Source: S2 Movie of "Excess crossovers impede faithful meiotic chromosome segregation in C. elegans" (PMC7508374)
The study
The authors use C. elegans strains with fused chromosomes to ask how the number of crossovers between homologous chromosomes affects chromosome organisation and behaviour in the oocyte meiotic divisions. In meT7, chromosomes III, X and IV are joined end to end, so there are four chromosome pairs instead of six; the fused one is recognised by its large size. Earlier work showed it can receive more than one crossover.

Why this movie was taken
It is one of 14 live recordings of meT7 oocytes, made to complement fixed images. GFP::TBB-2 (tubulin, microtubules) is shown in magenta and mCherry::HIS-11 (histone, chromosomes) in green. The left panel appears to be the merge and the right panel the chromosome channel alone. Worms were kept at 25°C overnight, then cut open and mounted on agarose. Frames are maximum projections of a 16 µm spinning disk confocal stack (1 µm steps), taken every 5 s; brightness was adjusted per channel. No clock or scale bar is visible in the frames supplied.

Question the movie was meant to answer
How do the chromosomes, including the fused one, behave during Meiosis I and Meiosis II in a living meT7 oocyte?

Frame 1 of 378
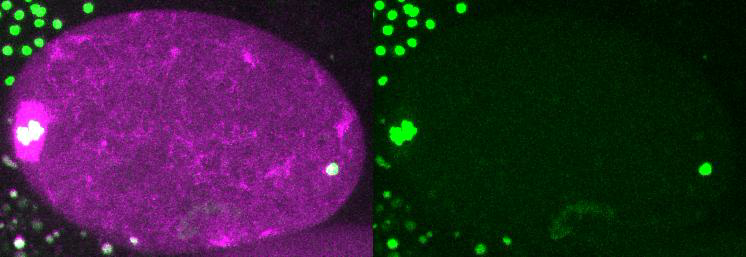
The oocyte is in Meiosis I, probably at metaphase, already fertilised and about to separate its homologous chromosomes. GFP::TBB-2 marks a compact barrel-shaped spindle pressed against the cortex at one end, its long axis roughly parallel to the cell surface, with mCherry::HIS-11 chromosomes clustered midway along it. In wild-type oocytes this acentriolar spindle shortens and turns perpendicular to the cortex around anaphase onset, so the orientation here suggests the first division has yet to begin. A compact histone-positive body at the opposite end is probably the sperm chromatin, kept far from the spindle; the similar bodies outside are probably other sperm nuclei. Microtubules also form a sparse mesh through the cytoplasm.

Normally a single off-centre crossover divides each bivalent into a short and a long arm. Cohesin is lost from the short arm at anaphase I, freeing the homologs, and kept on the long arm until sisters part in Meiosis II. Each division discards one set into a polar body. The III-X-IV fusion in meT7 can carry several crossovers, which could blur that division into arms, and the movie tests how it then separates. The chromosomes form a two-lobed mass in projection, so the four bivalents cannot be counted, nor the fused one identified with confidence.

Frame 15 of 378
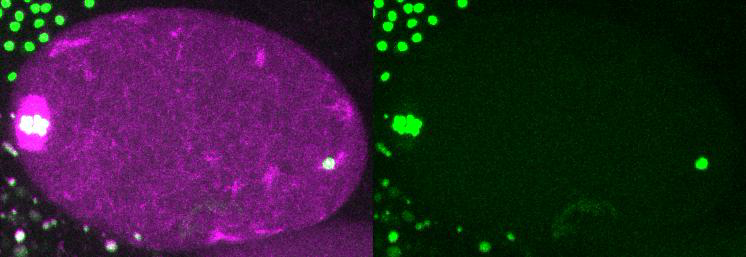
The oocyte is still at metaphase I, and its bivalents seem to be settling into a tidier plate. Over about 70 s the histone-marked mass goes from tilted to lying more squarely across the spindle, and a narrow gap resolves between two lobes. The lobes sit side by side across the spindle and neither moves toward a pole, so this is probably bivalents shifting within the plate or turning relative to the view, not homologs parting. The spindle remains parallel to the cortex with at most slight shortening, which also argues against anaphase.

In C. elegans oocytes, lateral microtubule bundles and chromosome-bound motors help align bivalents without centrosomes; similar forces probably act here. The fused bivalent still cannot be singled out. Elsewhere, cytoplasmic and cortical microtubule bundles keep changing shape and the fine mesh looks somewhat sparser, consistent with ongoing turnover, while the sperm chromatin stays compact at the far end.

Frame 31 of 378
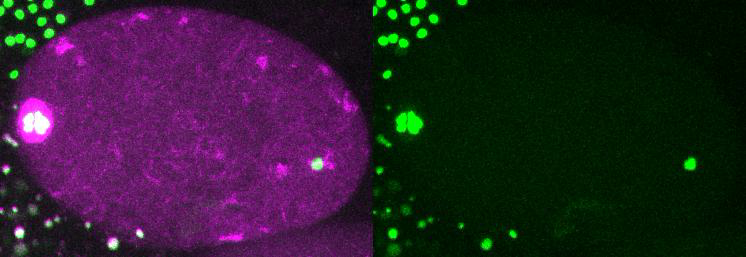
The spindle is shortening steadily, which suggests the oocyte is leaving stable metaphase and approaching anaphase I. Over about 80 s the GFP::TBB-2 barrel loses roughly a fifth of its length at an even pace, continuing the slight shortening of the previous interval, and becomes rounder while its width stays the same. In wild-type oocytes, the anaphase-promoting complex triggers this shortening, and dynein then turns the spindle perpendicular to the cortex; the same sequence has probably begun here. Tilting along the viewing axis could also foreshorten the spindle in projection. It has not clearly turned toward the cortex.

The homologs have not visibly separated. The gap noted earlier closed and then reopened, so it was not a lasting sign of a tidier plate; the bivalents are probably jostling or turning. The fused bivalent remains unidentifiable.

Near the cortex, a long microtubule bundle contracts into a compact clump, while the sperm chromatin drifts slightly inward, perhaps carried by cytoplasmic flow, yet remains far from the spindle.

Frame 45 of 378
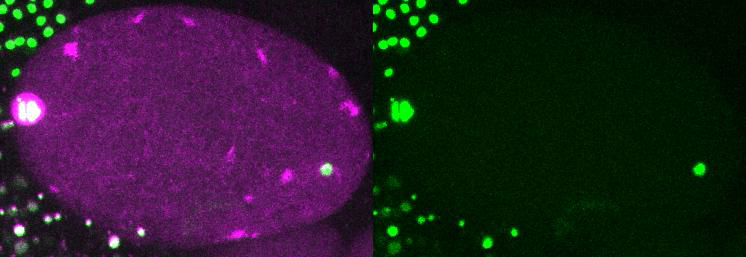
The spindle has finished most of its shortening and is being drawn against the cortex, which fits the run-up to anaphase I. Over about 70 s the GFP::TBB-2 oval loses roughly another quarter of its length and becomes almost round. A small point briefly forms on its inward side, possibly a pole swinging away from the cortex. Dynein-driven rotation is probably under way, as in wild-type oocytes, but a round profile hides the axis, and some foreshortening is possible.

The mCherry::HIS-11 masses resolve for a time into two bars stacked outward from the cortex. The gap between them does not widen and is narrower again by the end, so I cannot call homolog separation; the fused bivalent is still unidentifiable.

The cytoplasmic microtubule mesh fades as bundles condense into discrete clumps, suggesting a cell-wide change in microtubule stability, perhaps tied to falling CDK activity. The sperm chromatin drifts back outward, so its earlier inward movement was not sustained.

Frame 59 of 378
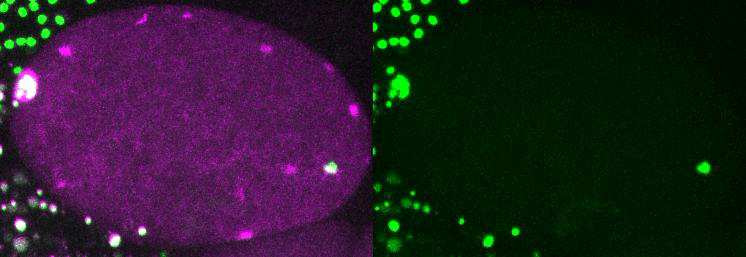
The spindle is being repositioned along the cortex, and the oocyte has still not visibly separated its homologs. Over about 70 s the spindle glides along the oocyte edge by most of its own diameter, past cortical microtubule clumps that barely move, so this is not simply whole-cell drift. It also turns relative to the view: the two histone bars merge within about 25 s into a lobed rosette, then open into an arch. Such a rosette would fit bivalents arrayed around the spindle axis and seen obliquely or end-on. Losing the two-bar pattern supports the earlier reading that it was not separation.

Dynein, which rotates wild-type spindles, is a likely driver, perhaps helped by cytoplasmic flow. The spindle outline ends longer along the cortex than deep, so perpendicular orientation is not established. Small histone bodies beside it are probably sperm outside, not lagging chromosomes.

The clumps become more compact, though fine cytoplasmic microtubules briefly reappear, so the mesh's earlier loss was not complete.

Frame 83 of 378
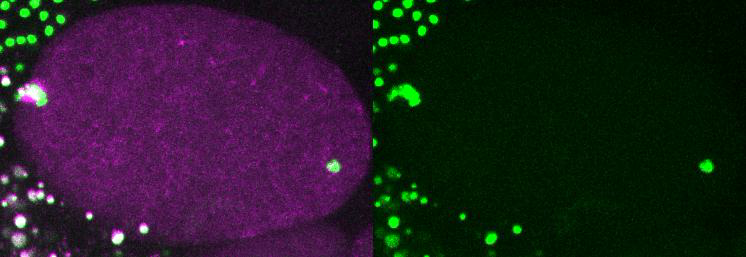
The oocyte has probably entered anaphase I, with chromatin parting perpendicular to the cortex and very unequally. Over about 120 s the histone-marked arch lengthens inward, most clearly in the second half, until a small, dim end lies near the cortex and a much larger mass lies deeper in the cytoplasm. The inner mass now projects beyond the GFP::TBB-2 signal, which dims and remains mainly alongside and within the arch. Spindle tubulin fades while the cytoplasmic background changes little, favouring local disassembly over bleaching. In wild-type oocytes, poles also lose microtubules during anaphase as chromosomes move outward.

The two ends still look joined, but part of the link and of the outer arm is a small body outside the oocyte, bright in both channels, that drifts across them in projection. A true bridge between homologs therefore cannot be read from this link, and a turning, unsegregated plate is not excluded. If the sets really are unequal, the fused bivalent may be moving inward as a unit.

The cortical clumps shrink and largely disappear while fine cytoplasmic microtubules become more evident, so the clumps were transient. The sperm chromatin stays compact but loses associated tubulin signal.

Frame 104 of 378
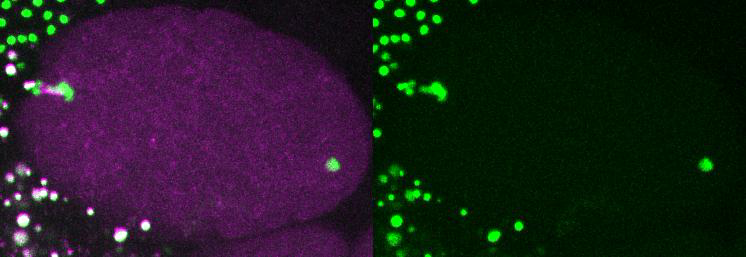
The oocyte is now separating chromatin in anaphase I, which rules out the unsegregated turning plate considered earlier, but the division looks strikingly unequal. Over about 105 s two or three small, dim lumps move to the cell margin, in line for the first polar body, while one large mass moves into the cytoplasm; a clear gap opens between them in the last 35 s. GFP::TBB-2 now marks a band between the sets, and in wild-type oocytes such midzone microtubules help push the chromosomes apart.

The inner mass carries at least three times the histone signal of the outer lumps, and this is a minimum because its brightness is clipped. Two companion meT7 recordings give nearly equal sets at this stage. The excess is what would be expected if both homologs of the fused III-X-IV bivalent stayed together on the inner side while only the small chromosomes divided, though identity is inferred from size.

The inner mass keeps a tapered tail pointing toward the outer set, which could be fused chromatin pulled outward and lagging. Most of the apparent link between the sets is a small two-channel body outside the cell crossing them in projection, so a persistent chromatin bridge is not shown.

The cell edge becomes gently scalloped, probably from cortical actomyosin contraction, while fine cytoplasmic microtubules fade. The sperm chromatin is unchanged.

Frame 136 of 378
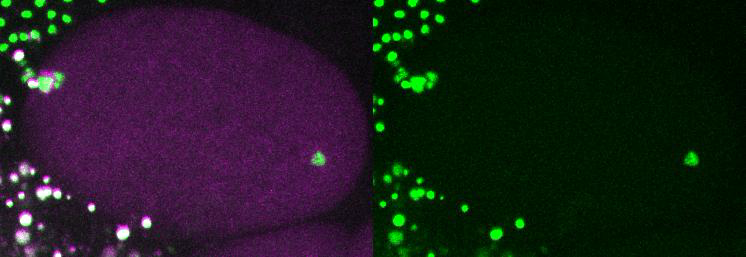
The oocyte is finishing Meiosis I and has probably cut off a small first polar body, keeping most of the chromatin. Over about 160 s the GFP::TBB-2 midzone draws out into a thin stalk and then is lost, while the outer histone set, two or three small lumps, ends dim and beyond the cell margin. The stalk probably reflects the closing cytokinetic ring, although no membrane marker shows abscission.

The lagging tail stays with the inner set and retracts into it within about 50 s of the stalk thinning, so this chromatin was retained in the oocyte. The retained set still carries well over twice the signal of the outer one, which supports the inference that the fused chromosome did not divide here. Elsewhere in C. elegans, unpaired chromosomes that lag in anaphase I tend to end up in the polar body [PMC4412107]; the tail here goes the other way, so it does not behave like a typical lagging univalent.

The inner set then returns toward the cortex and loosens into one large mass and smaller lobes with tubulin among them, probably beginning the Meiosis II spindle. A double body outside the cell, bright in both channels, overlaps its outer edge and is not chromatin of this division.

Cortical scalloping smooths away, consistent with actomyosin contractility easing after anaphase, and cytoplasmic tubulin becomes more uniform. The sperm chromatin remains compact and distant.

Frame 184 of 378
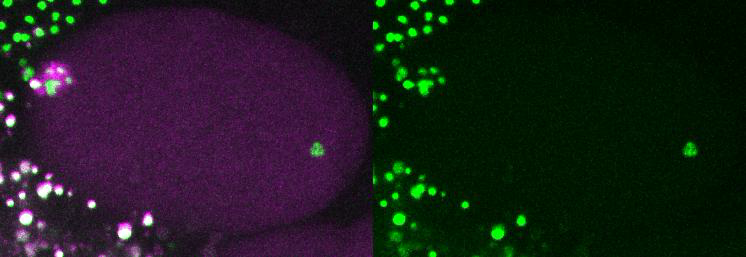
The oocyte is assembling its Meiosis II spindle around the chromosomes it kept, and these now show that Meiosis I was probably unequal. The chromosomes resolve into one large, irregular mass and three small bodies. The large mass carries about twice the histone signal of the three small ones together. One fused III-X-IV homolog holds roughly as much DNA as I, II and V combined, so it should match them, as it does in two companion meT7 recordings; twice that amount fits both homologs still together. The first polar body agrees: its signal is close to that of the three small bodies, and the oocyte keeps about three times or more what it discarded. The fused pair therefore probably failed to segregate, perhaps because several crossovers left no clear short arm to release. Depth and clipping limit the measurement, and no label identifies the chromosome.

Over 240 s, GFP::TBB-2 grows from a faint haze into a dense cloud, mostly in the second half of the interval. It gathers among the chromosomes rather than at two fixed poles, as expected without centrosomes, and no bipolar axis has formed. In wild-type oocytes, microtubule-sorting motors drive this assembly. The large mass stays intact at the spindle's edge, and no sister separation is visible.

The polar body shifts along the margin as a discrete lump and gains no comparable tubulin. The sperm chromatin remains compact and distant.

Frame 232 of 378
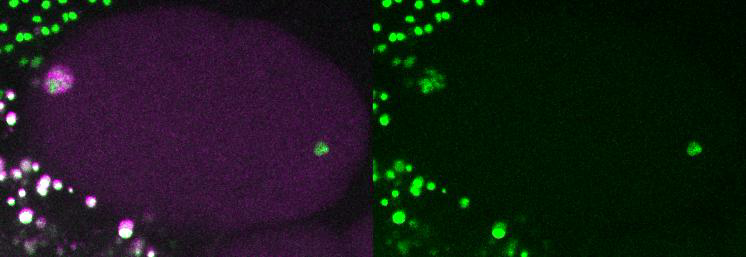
The oocyte is condensing its loose Meiosis II microtubule cloud into a compact spindle, probably approaching metaphase II. Over 240 s the GFP::TBB-2 signal stays near its maximum for most of the interval, then shrinks by about a quarter in area during the last minute, ending as a smaller, rounder ball beside the cortex. In other acentriolar spindles, motors bundle microtubules and focus them into poles, and similar sorting probably acts here, but no two-pole axis is evident.

The three small chromosomes gather into a short bar by about halfway, separated from the large mass by a tubulin-rich strip. This gap does not widen and is blurred at the end, so it probably reflects congression or rotation rather than sister separation. The large mass, the probable unsegregated III-X-IV pair, can still be made out as the brightest lobe at one edge of the cluster, though its outline is no longer distinct. If it does hold both homologs, the spindle is trying to align four joined chromatids instead of two. Some late dimming could be a focus change.

The first polar body moves along the margin with no visible strand to the spindle. The sperm chromatin remains compact and distant, as expected before meiosis ends.

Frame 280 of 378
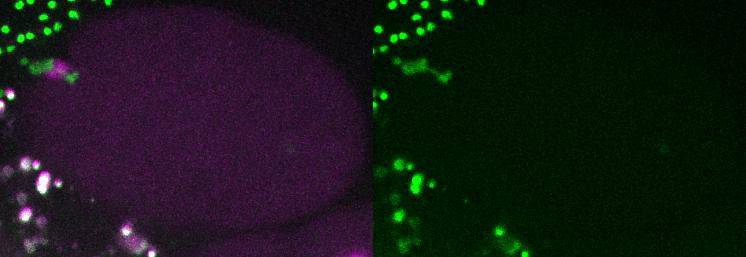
The oocyte has entered anaphase II and is probably separating the chromatin it kept. For the first 80 s or so, the mCherry::HIS-11 cluster opens into an arch with GFP::TBB-2 concentrated between its arms. The arms then draw apart, fastest in the last 80 s, one toward the cell margin and the other into the cytoplasm. Tubulin dims and narrows to a band between them, fitting midzone-driven separation. In wild-type oocytes, loss of the cohesin kept through Meiosis I releases the sisters. If both III-X-IV homologs are present, that release may have to free homologs as well.

A thin chromatin strand joins the sets in the second half. No outside body crosses it, so unlike the link seen in anaphase I it is probably a real bridge. Late-parting fused chromatids are the leading guess, but any lagging chromatin could look similar.

The outer set appears to grow because the first polar body, previously a separate lump at the margin, slides against its outer end and merges with it in projection about a minute before the end. Even before that, the outer set carries about 1.6 times the inner set's signal, though chromatin at the midzone makes the split uncertain. No second polar body has visibly separated.

The sperm chromatin vanishes within about 10 s while still compact, alongside several outside bodies, so a focus shift is likelier than decondensation.

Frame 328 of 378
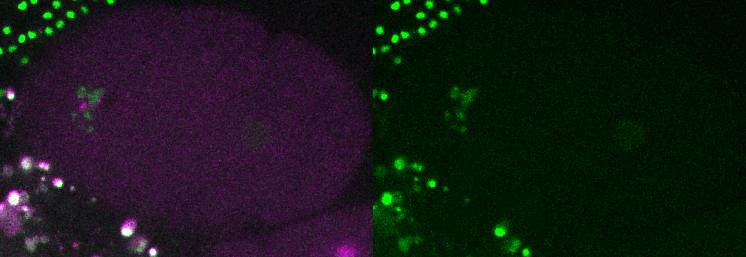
The zygote is leaving meiosis, and its two maternal sets begin to behave differently while still joined by chromatin. The outer set stays compact and bright, whereas the inner set loosens into three or four dim lobes, perhaps starting to decondense. GFP::TBB-2 breaks from a midzone band into two strips beside the bridge and then a small remnant, without the drawn-out stalk seen in Meiosis I. The bridge, perhaps fused III-X-IV chromatin, might hinder ring closure.

All the chromatin shifts away from the margin together. A dim, round, tubulin-free body separates from the outer set and travels with it; its path and brightness fit the first polar body. Since that body lay beyond the cell margin and also ends within the outline, the shift may be chromatin and polar body sliding over the cell surface in projection, or the cell turning. It does not show that the outer set was retained, and no second polar body can be called extruded or failed. In wild type the second polar body is mobile beneath the permeability barrier [PMC5603424].

The sperm chromatin reappears still compact, then swells between two- and threefold in diameter and moves inward as a male pronucleus, consistent with falling CDK activity.

A one-sided furrow deepens, then persists, probably through cortical actomyosin contraction.

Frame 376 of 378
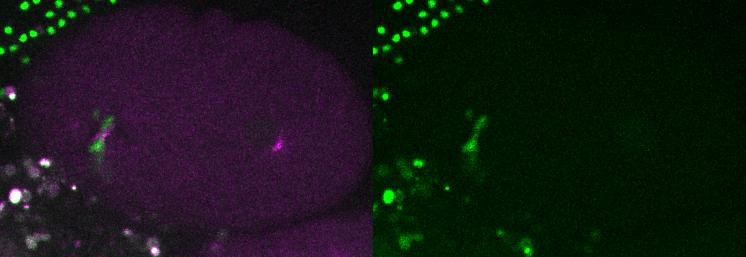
The zygote is starting to use its paternal centrosomes, while its maternal chromatin takes two different forms. GFP::TBB-2 first shows faintly beside the male pronucleus, then brightens in the last 80 s or so into a small focus with a short extension. This is probably the sperm-derived centrosomes recruiting pericentriolar material and nucleating microtubules. The pronucleus excludes tubulin as its histone signal fades, fitting chromatin dilution by swelling.

The inner maternal lobes merge and blur into a faint, spreading smear, probably decondensing toward a female pronucleus, although a focus change could add to this. The outer set instead stays condensed and draws out into a bright strand with tubulin along it, its inner end abutting the smear. In the two companion meT7 recordings the inner set also dims and loosens while the outer one stays bright beside a tubulin remnant, so the strand probably combines the outer, polar-body-side set with bridging chromatin. The probable first polar body persists beside it as a dim round body. No rounded female pronucleus is visible, and the movie does not show whether the strand lies inside the zygote or in a second polar body.

The furrow relaxes into shallow ruffles shifted toward the maternal end. In wild-type zygotes, the centrosome cue clears contractility from the nearby cortex, so polarisation may be beginning.

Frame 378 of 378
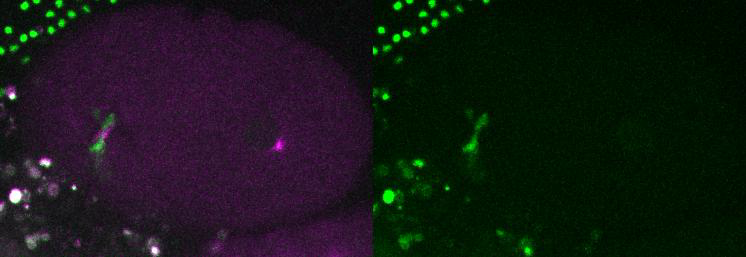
The zygote changes little over these last 10 s, so the recording ends with paternal structures maturing while the maternal chromatin remains linked. The GFP::TBB-2 focus stays tight against the edge of the male pronucleus, as expected for sperm-derived centrosomes, and is slightly brighter, continuing its recent rise; no separation into two centrosomes is visible.

The bright maternal strand, probably the outer anaphase II set with bridging chromatin, keeps tubulin along it, and the faint inner smear has not rounded into a pronucleus. The strand could include the fused III-X-IV, which would fit an unsegregated pair causing trouble again in the second division, but without a chromosome-specific or membrane label the movie cannot show that, nor whether a second polar body formed. The pronuclei have not met, so the consequences for the first mitosis remain unseen.

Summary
An oocyte must discard chromosomes twice, using spindles without centrosomes near its cortex. Here the barrel-shaped Meiosis I spindle shortened steadily from the first minute, was nearly round by 3.7 min, then slid along the cortex and probably rotated. Chromatin began parting by about 7 min, with a clear gap near 8 min and midzone tubulin between the sets, but the division was unequal: a few small lumps left in the probable first polar body by 11 min, while a large mass, with a lagging tail that retracted into it, stayed behind.

Microtubules regrew around the retained chromosomes (11–15 min), which resolved into one large mass and three small bodies, and compacted into a Meiosis II spindle (by 19 min). Anaphase II was under way by 23 min, with a chromatin bridge. The inner set then loosened and faded while the outer set stayed condensed, as a strand beside residual tubulin. The sperm chromatin decondensed into a male pronucleus from about 24 min, and a tubulin focus, probably at the paternal centrosomes, grew beside it by 31 min.

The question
The movie answers this partly. The three small chromosomes appear to segregate normally in Meiosis I, but the fused III-X-IV pair probably does not: both homologs seem to stay in the oocyte. The large retained mass has about twice the histone signal of the three small bodies together, the polar body matches the small bodies alone, and the oocyte keeps about three times or more what it discards (frames 104–190). Two companion meT7 movies, measured the same way, give a large body close to the three small ones and nearly equal sets. An apparent Meiosis I bridge is mostly a body outside the cell crossing in projection. In Meiosis II the sets part but remain bridged (frames 268–378), and whether a second polar body forms is not resolved. Clipped brightness, projection and the lack of a chromosome-specific label limit this; one oocyte cannot establish cause or frequency.

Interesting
1. The fused pair seems to go undivided to the inner pole. Several crossovers may leave no clear short arm to lose cohesin, so the homologs stay linked. I am fairly sure the sets are unequal, less sure that the excess is III-X-IV, and guessing at the mechanism. Tag the fused chromosome, mark crossovers with COSA-1 and cohesin with REC-8, and ask whether nondisjunction follows crossover number.

2. Anaphase II leaves a bridge, perhaps because a retained pair must now release homologs and sisters together. The outer set stays condensed while the inner one loosens, so the two may already lie in different compartments. Confidence is moderate in the bridge, low in its cause. Add a membrane marker, image the full depth, and compare oocytes with equal and unequal Meiosis I.

3. Cortical microtubule clumps form as the spindle shortens, shrink during early anaphase I, and the cell edge then becomes scalloped. In other work, microtubules under the oocyte cortex stiffen it against actomyosin-driven ingression [PMC10569601], so clump loss may permit the scalloping. The order is clear, the link a guess. Image myosin with tubulin, and test whether stabilising microtubules keeps the clumps and smooths the edge.

